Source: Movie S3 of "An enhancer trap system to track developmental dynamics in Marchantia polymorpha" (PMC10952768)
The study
The authors made a library of enhancer trap lines in the liverwort Marchantia polymorpha, in which a nuclear reporter is switched on by regulatory DNA near a random insertion site. They use selected lines to follow cell types in growing gemmae (clonal propagules), regenerating tissue and sporelings, and to test auxin responses.

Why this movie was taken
It is part of the auxin tests on line ET239-P64, used as a marker for the margin tissue, the rows of cells at the gemma edge. This living gemma was grown on medium with 1 µM of the synthetic auxin NAA. Yellow: nuclear mVenus, the enhancer trap reporter. Red: mScarlet membrane marker, expressed constitutively to outline cells. The chlorophyll channel is omitted. By the paper's convention, the stalk scar is at the bottom and the two apical notches are at the sides. Imaging began 1 day after removal from the gemma cup; the clock shows elapsed hours, 0 to 13.5 h over 27 frames (about 31 min apart, if evenly spaced). Scale bar 100 µm.

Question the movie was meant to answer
Where is the nuclear marker signal in a gemma grown with added auxin, does its distribution change over time, and if so, how do cells with signal arise?

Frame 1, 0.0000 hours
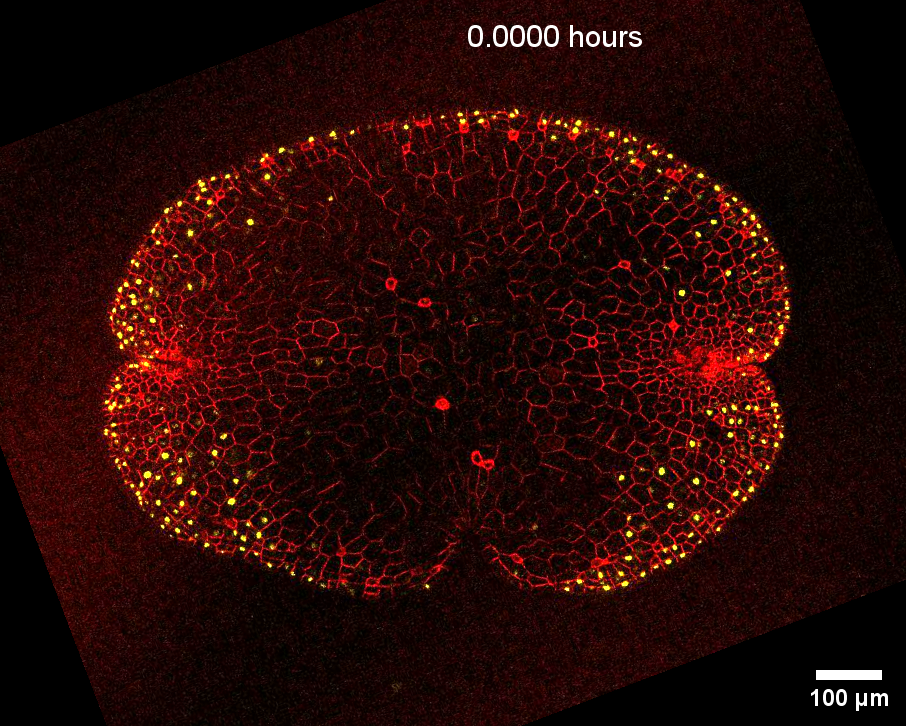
The gemma is a flat clonal propagule with a stem-cell zone in each of its two apical notches. In Marchantia generally, these zones supply new cells that divide, move outward relative to the notch, enlarge and differentiate. They are also thought to be major auxin sources, so 1 µM NAA in the medium should flatten the normal auxin differences between notch, margin and centre. ET239-P64 reports whether cells hold a margin-type regulatory state: mVenus marks nuclei where the trapped enhancer is active, though lasting protein could outlive that activity. The clock counts imaging time, starting a day after removal from the cup, so this gemma had probably been exposed to NAA well before this frame.

At the start, the pattern is strongest at the margin. mVenus nuclei line the outermost cell rows around most of the perimeter, thinning toward the stalk scar. The larger cells of the centre are nearly all negative, and the small, crowded cells deep in each notch show little signal. Identity is not confined to the edge, however: over a third of the marked nuclei lie more than 40 µm inside it, mostly in the lobes flanking the notches. In the study's two other movies of this line, which mention no added auxin, fewer than a tenth do over the first 28 hours. The inner cells are therefore probably an effect of the earlier NAA exposure, although age and imaging differ. Isolated cells have intense membrane signal. Those near the edge are probably oil body cells, which are distributed along the edges of gemmae (PMC11132968); those in the centre are unidentified.

The coming frames can test whether further positive cells arise by division of marked cells or by new activation in unmarked ones.

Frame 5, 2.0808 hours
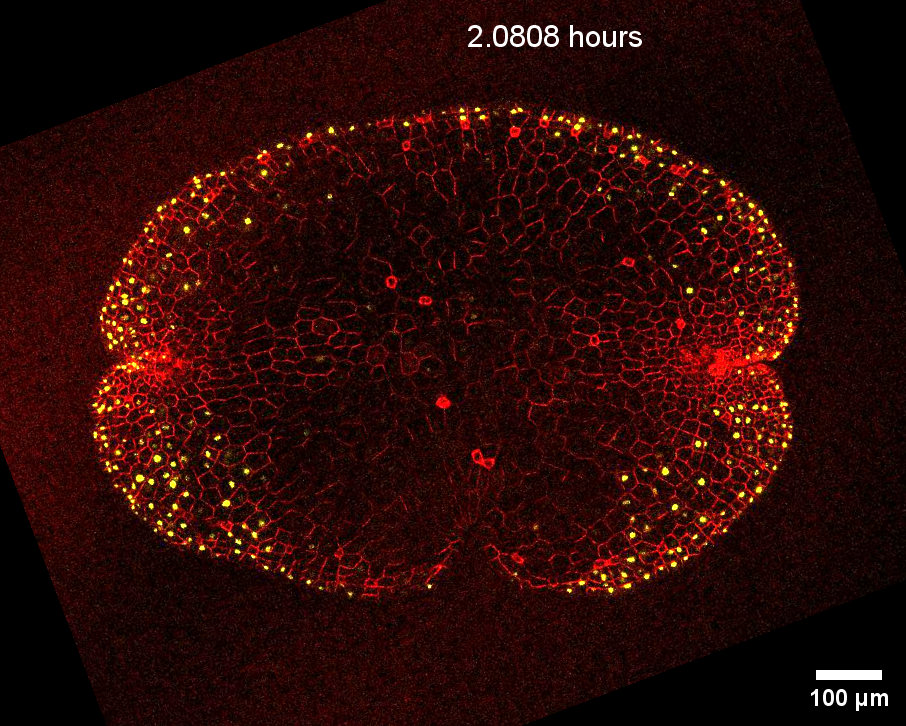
The gemma is growing mainly around its notches while more lobe cells come to show the margin marker. The body lengthens by about 3% along the notch-to-notch axis. The intensely labelled cells in the centre barely move, whereas marked cells near the right notch shift outward, so the expansion is concentrated in the young tissue beside and behind the stem-cell zones. Turgor-driven enlargement probably accounts for most of this.

Reporter-positive cells at the edge and the isolated ones further inward persist, with no loss of margin identity over these two hours. In the lobes, about fifteen nuclei that were dim or undetected brighten lastingly, and distinct marked nuclei rise by about 12%. They brighten in place, without a bright parent splitting. That favours mVenus accumulating in existing cells over inheritance by division, although small focus shifts could reveal some nuclei and divisions could fall between frames. Nuclei along the margin far from the notches keep their brightness, so the gain is local to the lobes. The large central cells remain almost entirely negative, so auxin has not switched the enhancer on throughout the gemma.

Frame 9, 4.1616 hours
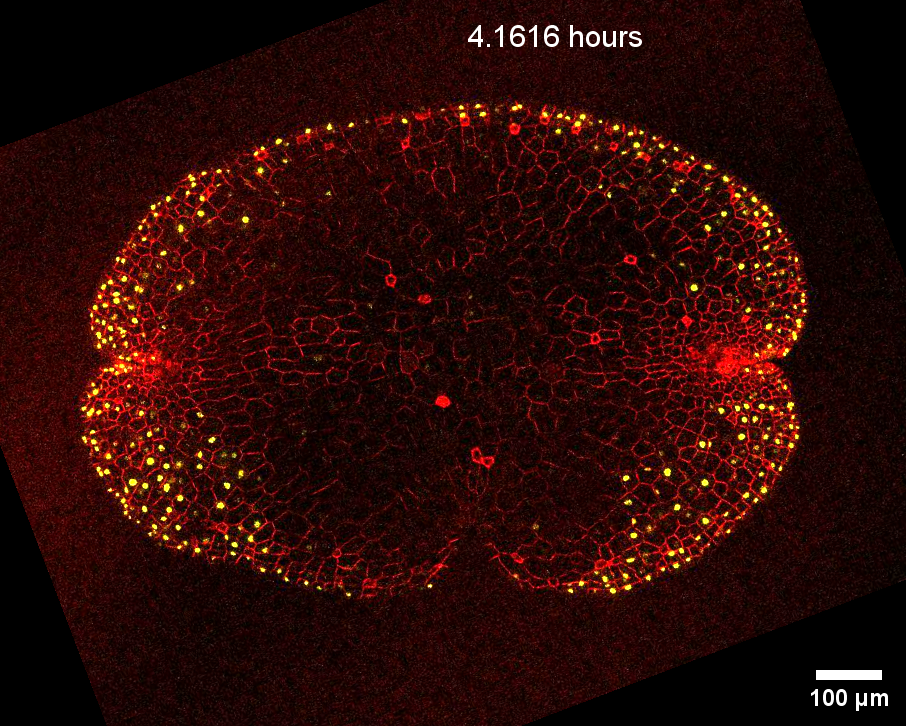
The young tissue around the notches keeps adding margin-marked cells while the mature centre stays quiet. The gemma lengthens by nearly 3% along the notch-to-notch axis, with only about 1% gain in width. The intensely labelled cells show the gradient: central ones hold still, while those nearer the right notch are carried progressively further outward. Expansion therefore continues in the notch regions at about the earlier pace, with no sign that it has stalled on NAA.

mVenus-positive nuclei become about 8% more numerous, in lobes beside both notches, and some sixteen dim nuclei brighten gradually and stay bright. Meanwhile, the large bright nuclei further inward persist singly. This again favours the enhancer switching on, or mVenus building up, in cells of the young lobes. Among the crowded small nuclei, division of marked cells cannot be excluded, because parents and daughters are not resolved. The centre remains nearly all negative, so added auxin alone is still not enough to activate the marker there.

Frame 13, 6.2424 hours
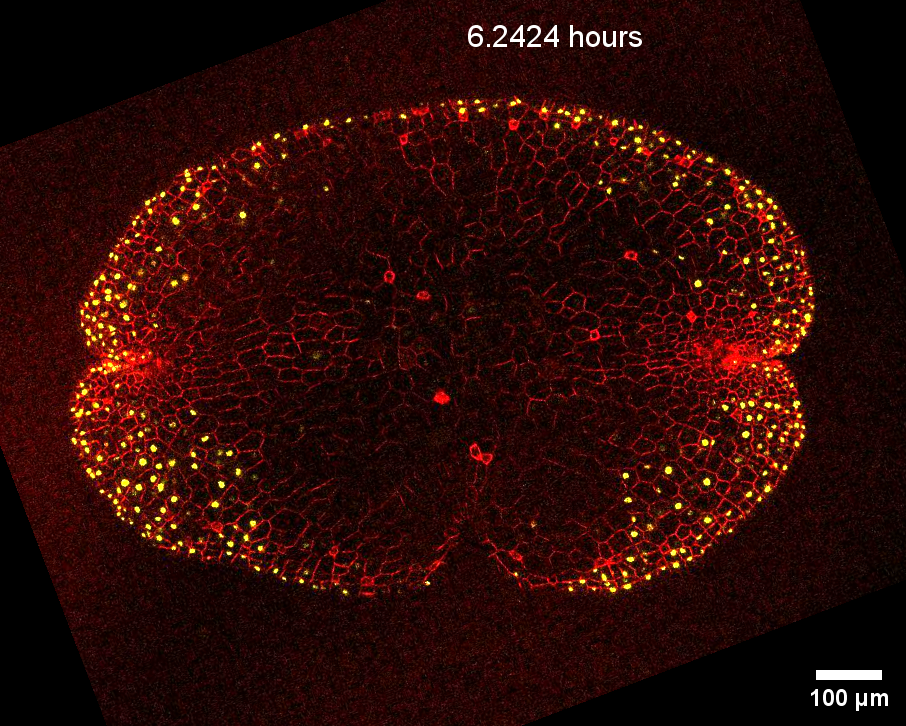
The notch regions keep pushing the lobes outward, and further lobe cells build up the margin marker. The gemma gains about 2.5% more along the notch-to-notch axis and about 1% in width. The pace is steady, so growth on NAA shows no arrest. The displacement is graded: the intensely labelled central cells stay nearly fixed relative to one another, the one nearest the right notch moves outward, and the lobe tips move furthest. This fits cell production and turgor-driven enlargement close to the notches.

The outline of the mVenus domain changes little, but it fills in. About fifteen faint nuclei in the young lobes strengthen in place and stay bright, most evidently in the lobe away from the stalk scar beside the right notch, where small cells just inside the edge light up one after another. Their signal climbs over several frames beside neighbours that remain dim, which is what continuing reporter accumulation would produce; enhancer activity probably varies between neighbours sharing the same auxin supply. The large bright nuclei inside the lobes remain single and travel with their tissue, so these cells have not visibly divided. Division among the small, crowded edge cells remains unresolved, and the mature centre still shows only rare, faint signal.

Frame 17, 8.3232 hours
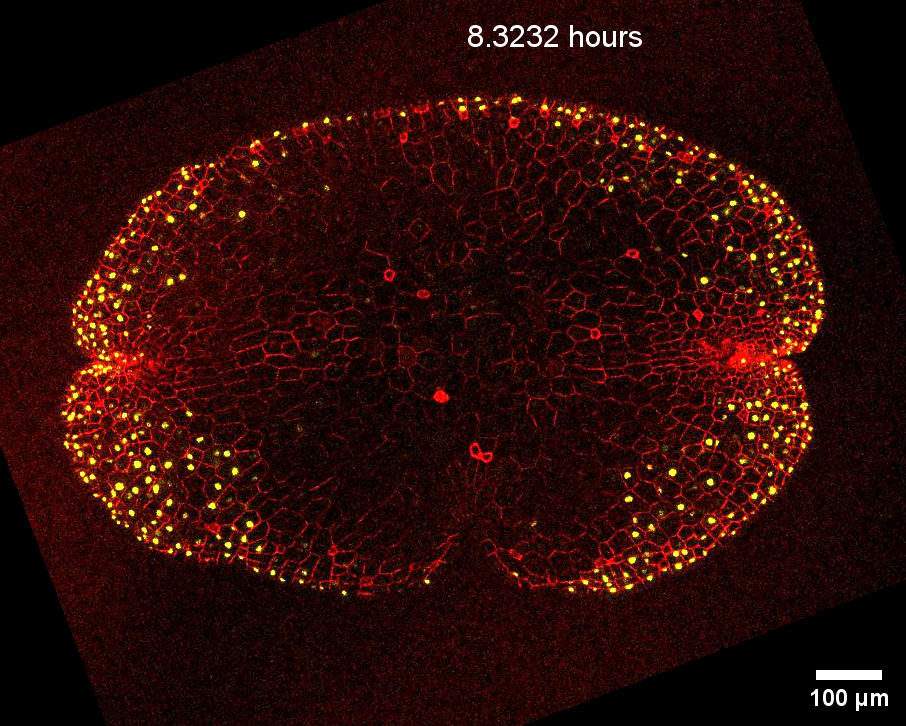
The notch regions continue to drive growth, and marked tissue is carried outward while a further set of lobe cells gains the marker. The gemma lengthens by nearly 3% along the notch-to-notch axis over about two hours, with hardly any gain in width. The pace matches earlier intervals, so growth on NAA still has not visibly slowed. The central cells stay almost fixed while the lobes advance, as expected if expansion is strongest in young tissue around the notches.

Large mVenus-positive nuclei inside the lobes remain single and keep nearly the same neighbours, so marker-positive cells there persist without dividing. Beside the right notch, closely spaced nuclei of similar brightness could be sisters from divisions before imaging, but they have been separate since the first frame. About eleven faint nuclei rise well above frame-to-frame flicker and stay bright, and none fades comparably, so fresh activation or accumulation continues, a little more slowly than before. The mature centre stays almost wholly negative, so prolonged auxin exposure alone still does not confer the marker state there.

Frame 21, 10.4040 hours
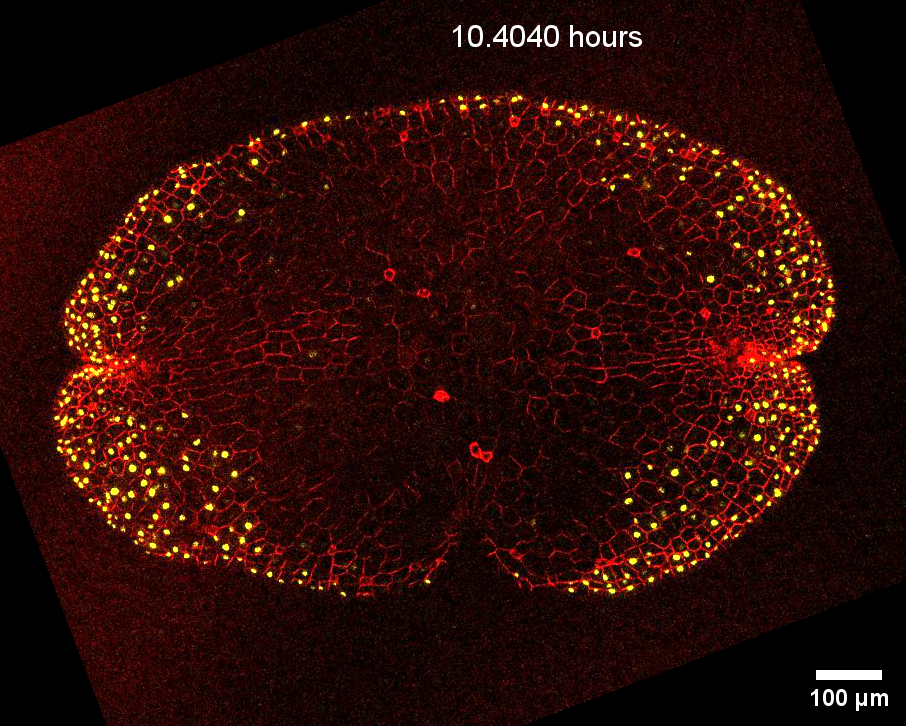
More cells in the young lobes gain visible mVenus, again by brightening in place rather than by an observable division. About fourteen nuclei climb from faint to bright over these two hours and none fades comparably, so existing cells are probably still switching the enhancer on or accumulating reporter. Gains occur in the lobes on both sides of the right notch and in the stalk-scar-side lobe of the left one.

One change can be mistaken for a mitosis. Just inside the margin of the stalk-scar-side lobe of the right notch, a nucleus pressed against its cell wall until about 8.8 hours rounds up nearer the cell centre by 9.4 hours, a shift of roughly 8 µm. It then sits close to a second nucleus that was already marked in the neighbouring cell, so the two look like a new pair, but no nucleus has split. Repositioning of this kind can precede division or simply follow cell growth; the movie does not say which. All the large inner nuclei of this lobe can be followed through the same interval and stay single. Among the crowded small nuclei near the notch, divisions could still go unresolved.

The gemma lengthens by another 2.5% or so notch to notch, with no clear gain in width, as young lobes move outward past a nearly fixed centre. The mature centre remains almost wholly negative, so the marked population still looks confined to margin and young lobe tissue.

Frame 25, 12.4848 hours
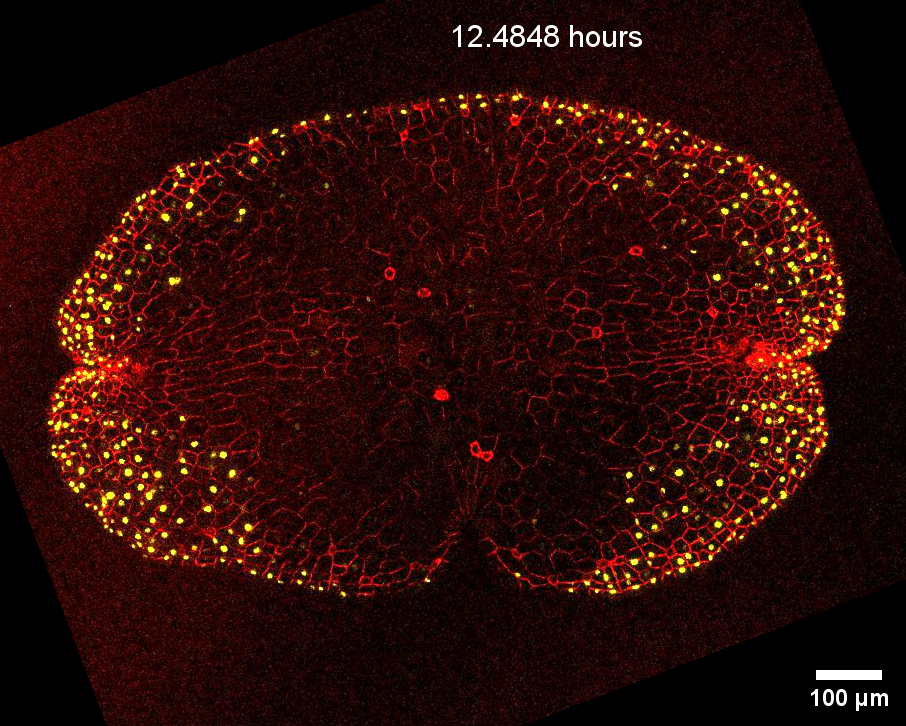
The gemma continues to grow from the tissue around and behind its notches, and the lobes keep filling with marked cells. It lengthens by about another 2% notch to notch with no measurable widening, close to the earlier pace, so growth on NAA has still not arrested. The intensely labelled central cells stay fixed, the one behind the right notch is carried outward, and the notch travels with its lobes. Extension therefore includes cells behind the notch as well as the lobes beside it, probably through turgor-driven enlargement of recently formed cells.

Distinct marked nuclei rise by about 6%, with some nine faint ones in the young lobes strengthening lastingly, so reporter accumulation continues at a slightly lower rate. No division of a marked cell is clear; most large inner nuclei stay single and move with their neighbours. In the lobe away from the stalk scar near the left notch, two inner nuclei that were already separate drift together until they touch, so their new contact is nuclear movement rather than mitosis. The mature centre remains almost wholly negative, so marker-positive cells are still confined to the margin and young lobes despite auxin throughout the medium.

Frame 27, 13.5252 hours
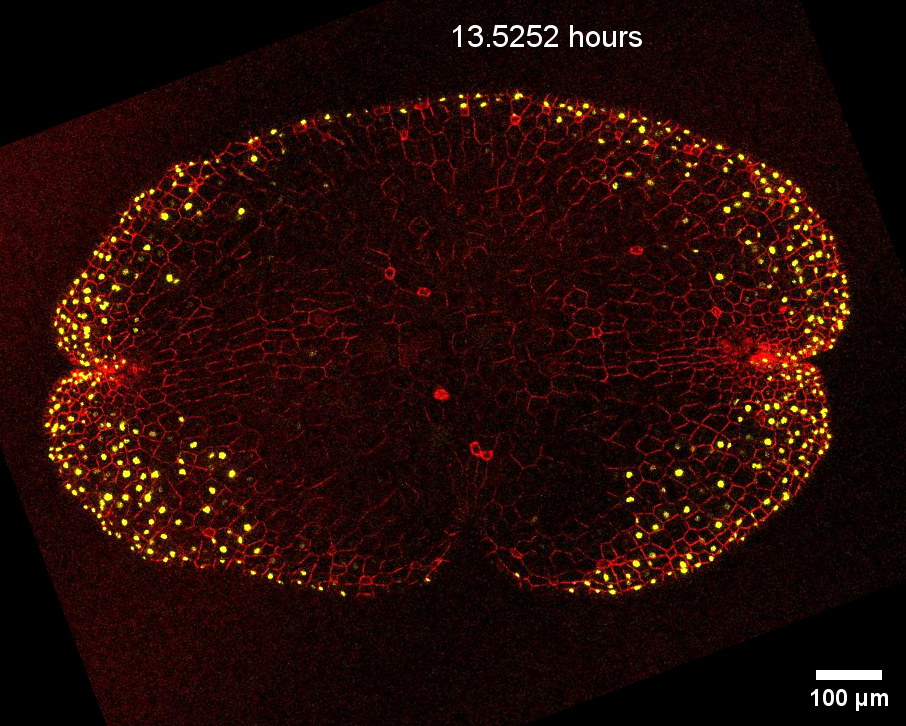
The gemma keeps extending at its earlier pace, about 1% notch to notch in this hour with no measurable widening. Over 13.5 hours of imaging on NAA, it has lengthened by roughly 17%, mostly in the young tissue beside and behind the notches, while the intensely labelled cells at the centre hold still.

Marked cells hold their state, and their large inner nuclei are carried outward with their neighbours. No new division is clear. A two-lobed mVenus signal inside the lobe away from the stalk scar, near the left notch, becomes unequal, but it consists of two nuclei that were separate for hours and have come to touch, so it is not a mitosis. Both reporters dim together in the last frame, so the slight drop in mVenus there is not a loss of marker activity.

By the end, the marker still occupies the margin and adjoining young lobes, more densely than at the start, and the mature centre has not switched it on. Competence to express it probably depends on position or developmental age, not auxin supply alone. Marked cells arise mainly by gradual brightening of nuclei that were faint or unmarked; division of marked cells may contribute, especially in the crowded notch tissue, but is not demonstrated.

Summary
The gemma grows from a stem-cell zone in each of its two notches. In Marchantia generally, these zones supply cells that divide, move away and enlarge. When imaging starts, a day after removal from the cup and probably well into NAA exposure, mVenus marks the edge rows and many inner cells of the lobes, but is sparse toward the stalk scar and nearly absent from the centre. Over 13.5 h the gemma lengthens by about 17% notch to notch and widens by only about 4%, at a nearly steady pace. The central cells hold still while young tissue beside and behind the notches is carried outward, probably by turgor-driven enlargement combined with cell production. Distinct marked nuclei increase by roughly half, throughout the movie and almost entirely in the young lobes, as faint nuclei brighten over several frames and stay bright. Margin nuclei far from the notches keep a steady brightness. No marked nucleus is clearly seen to split; an apparent new pair near the right notch between 8.8 and 9.4 h is a nucleus moving beside one already marked. The mature centre remains almost wholly negative.

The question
The movie answers most of this. Signal location is clear: from 0 to 13.5 h it occupies the margin and the lobes flanking the notches, including cells several rows inward. The outline of that domain stays stable while it enlarges and fills with more positive nuclei (compare 0, 8.3 and 13.0 h). Most newly marked cells arise by gradual brightening of nuclei that were faint or unmarked, which favours enhancer activation or reporter accumulation in existing cells. Focus shifts could reveal a few, and divisions among the smallest nuclei at the notches cannot be resolved, so some inheritance is not excluded. In the study's other two movies of this line, which mention no added auxin, marker nuclei stay almost entirely within the outer rows over the first 28 h: under a tenth lie more than 40 µm inside the edge, against over a third here. NAA therefore probably widens the marked zone, although age, size and imaging differ between the gemmae.

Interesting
First, the gain in marked cells is uneven. Marked inner cells extend further inward in the stalk-scar-side lobes, already at 0 h. By the end, bright nuclei have nearly doubled in both lobes of the right notch and risen by nearly two-thirds in the left scar-side lobe, but only by about a quarter in the opposite left lobe. The two notches may differ in stage or auxin response. I am fairly sure of the pattern here, not that it is general. Compare many untreated and NAA-treated gemmae in full z-stacks.

Second, strongly marked inner cells sit beside dim or negative neighbours of similar position, and several persist for 13.5 h. Enhancer activity may depend on lineage or cell-cycle state, or old mVenus may linger. The mosaic is clear; its cause is a guess. A destabilised reporter combined with a cell-cycle marker and lineage tracking would separate these.

Third, growth is strongly directional, with cell files running inward from the notches. Oriented divisions or anisotropic walls could channel expansion, but regional differences in growth rate set by the notches are sufficient in models to shape the thallus (PMC5226888). I am confident about the growth, less about the mechanism. Cell segmentation with microtubule and cellulose imaging, with and without NAA, would test it.

